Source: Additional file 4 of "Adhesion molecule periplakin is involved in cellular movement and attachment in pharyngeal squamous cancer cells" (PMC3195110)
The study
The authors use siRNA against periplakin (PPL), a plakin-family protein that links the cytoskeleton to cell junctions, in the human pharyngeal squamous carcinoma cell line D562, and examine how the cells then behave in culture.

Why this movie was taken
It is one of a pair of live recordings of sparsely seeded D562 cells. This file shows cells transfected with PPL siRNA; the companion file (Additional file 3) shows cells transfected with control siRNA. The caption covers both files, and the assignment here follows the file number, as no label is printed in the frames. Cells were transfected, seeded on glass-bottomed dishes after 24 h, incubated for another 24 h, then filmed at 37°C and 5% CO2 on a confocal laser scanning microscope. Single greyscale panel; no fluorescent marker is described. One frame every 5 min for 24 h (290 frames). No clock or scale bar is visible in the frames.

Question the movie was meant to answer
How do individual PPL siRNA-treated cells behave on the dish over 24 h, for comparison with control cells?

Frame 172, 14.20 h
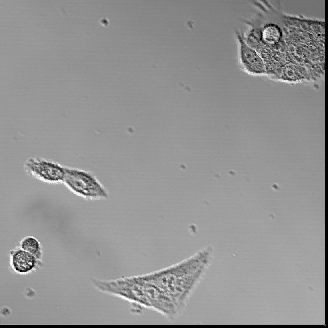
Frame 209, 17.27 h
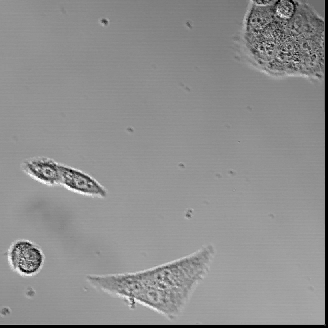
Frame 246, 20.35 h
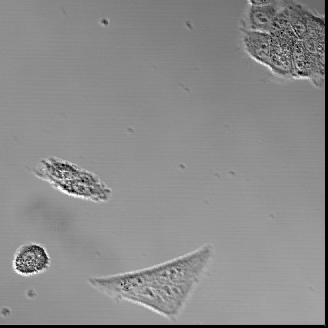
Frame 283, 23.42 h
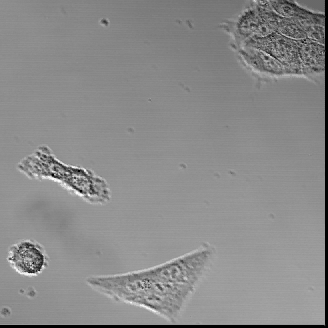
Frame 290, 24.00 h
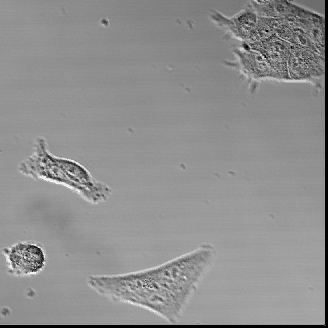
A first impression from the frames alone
Unspread sisters press into one another and come apart again, possibly reversible cell-in-cell (entosis-like) invasion. Seen: the daughters touch narrowly at 13.70 h, share a flat border at 14.37 h and form a cap-on-sphere or bean shape at 15.03-15.70 h. They fit one near-circular outline at 17.27 h, are notched again at 17.77 and 19.18 h, and form one oval at 19.85-20.35 h. An internal border is visible again later. Known: in other epithelial and carcinoma cells, weak matrix adhesion and mitotic rounding favour cadherin-dependent entosis. Inference: one sister may repeatedly start to enter the other without completing it. Simple vertical overlap of two swivelling spheres is the main alternative.

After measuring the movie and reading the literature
Rounded sister cells press together, apparently staying separate
After one weakly attached cancer cell divided, its two rounded daughters pressed together and kept changing outline for about ten hours; nothing in the film shows one entering the other, though a shallow cup cannot be ruled out, and a cell pair in the control film made similar shapes.

The observation is largely real, in one pair. A rounded cell at lower left divides at frames 160-162. Its daughters touch narrowly until about frame 172, then form a straight seam (14.3-14.8 h), a cap or bean (15.0-15.9 h), a near-single outline (17.2-17.5 h), two lobes, a crescent or comma (18.4-19.5 h), an oval (19.7-20.35 h) and two lobes again. Debris barely moves, so this is not drift. After compaction the sisters do not come apart; only the notch deepens and shallows.

Two tests weaken what I can say about the cause. First, the decisive test, a membrane-labelled z-stack, cannot be done here. Second, the long axis does swing widely, from -35° to +76°, to -72° and on to +48°, but its speed does not track aspect ratio or footprint (rho -0.16 and -0.05, both non-significant). Swivelling is therefore seen, but not shown to explain the outline.

Footprint is suggestive only. The pair averages 1.23 times the mother from frame 170, minimum 1.07, and 1.24 in the 'near-circular' phase, near the 1.26 expected for two half-volume spheres. Yet when two lobes were plainly visible at frames 162-172 it was just 1.03-1.17, perhaps because one daughter lay partly over the other. Footprint cannot exclude a shallow cup. An automated seam score also failed in the later frames.

What argues against cell-in-cell is visual: no enclosed cell, vacuole-like halo or crescent nucleus, and two lobes return each time. One pair in the control-siRNA movie shows similar shapes, including a near-round outline with a seam visible inside it. Its parentage is unknown and its area could not be measured reliably. The other isolated rounded pair in the PPL movie kept a narrow contact. So the count is 1 of 2 PPL pairs and 1 control pair: no rate and no periplakin effect can be claimed.

The source paper uses the movie for migration distance only; Figures 1-4 and Additional file 5 do not address this. The nearest paper opened, PMC5505699, already reports daughters engulfing each other after mitosis, and escape of internalised cells is also published. What is left is a description of one doublet.

I favour a compacted, deforming doublet of two separate cells at about 75%, mainly vertical overlap at about 12%, and reversible cupping at about 10%. Contact expansion by lowered tension is established elsewhere and untested here.

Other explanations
(a) Partial, reversible entosis-like cupping, about 0.1. For: rounded, weakly spread, post-mitotic cells; transient cap/crescent shapes; published precedents. Against: no enclosed cell or vacuole; two lobes return; similar shapes in 1 control pair. Not excluded: footprint is weak evidence.
(b) Mainly vertical overlap of two swivelling spheres, about 0.12. For: the axis swings widely; the low footprint at 162-172 fits one daughter partly above the other. Against: the straight seam shows real flattening; axis speed does not track outline or footprint.
(c) Failed cytokinesis or sister re-fusion, about 0.02. For: seam faint at 238-246 and 276-290. Against: lobes and border return at 249-268.
(d) Drift or duplicated frames, below 0.01.
(e) PPL-specific effect: not supported; 1 of 2 PPL pairs and 1 control pair allow no rate comparison.

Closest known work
NEAREST, PMC5505699 (passages opened): mitosis-driven entosis in Cdc42-depleted 16HBE and cancer lines, including one daughter invading the other (text; Video 3 'Cell 1 daughters engulf each other'). Same: post-mitotic epithelial sisters in contact, DIC time-lapse. Differs: true internalisation there, none seen here.
PMC9102690 (passages opened): review; 12-18% of internalised cells released. Differs: release follows full internalisation.
PMC10907354 (passages opened): repeats those figures.
PMC5624876 (passages opened): entosis stages in adherent A431 and MCF7, with vacuole and flattened outer-cell protrusion; neither visible here.
PMC3722483 (passages opened): cadherin adhesion and lowered interfacial tension expand contacts; closest to the favoured explanation, not about carcinoma sisters.
PMC6481720 (abstract only): suspended doublets under mechanical load. PMC7563411, PMC9280122 (abstracts only): cell-in-cell in head/neck and oral carcinoma.
LEFT AS NEW: only a description of one doublet rocking for about 10 h in this cell line; no new mechanism.

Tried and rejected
Local-contrast segmentation included the halo and was replaced by dark-body thresholding. The 'covered perimeter' score was noisy (0.2-0.6) and its lobe angle flipped; not used. The seam score failed after about frame 183. Phase-correlation drift was unreliable, replaced by debris centroids. Axis speed does not explain outline or footprint: the earlier claim that outline changes coincide with the swing is withdrawn. Control-pair segmentation ran into the image border and surrounding fibres in most frames, so its areas are not used. The footprint argument is downgraded after the 162-172 check.

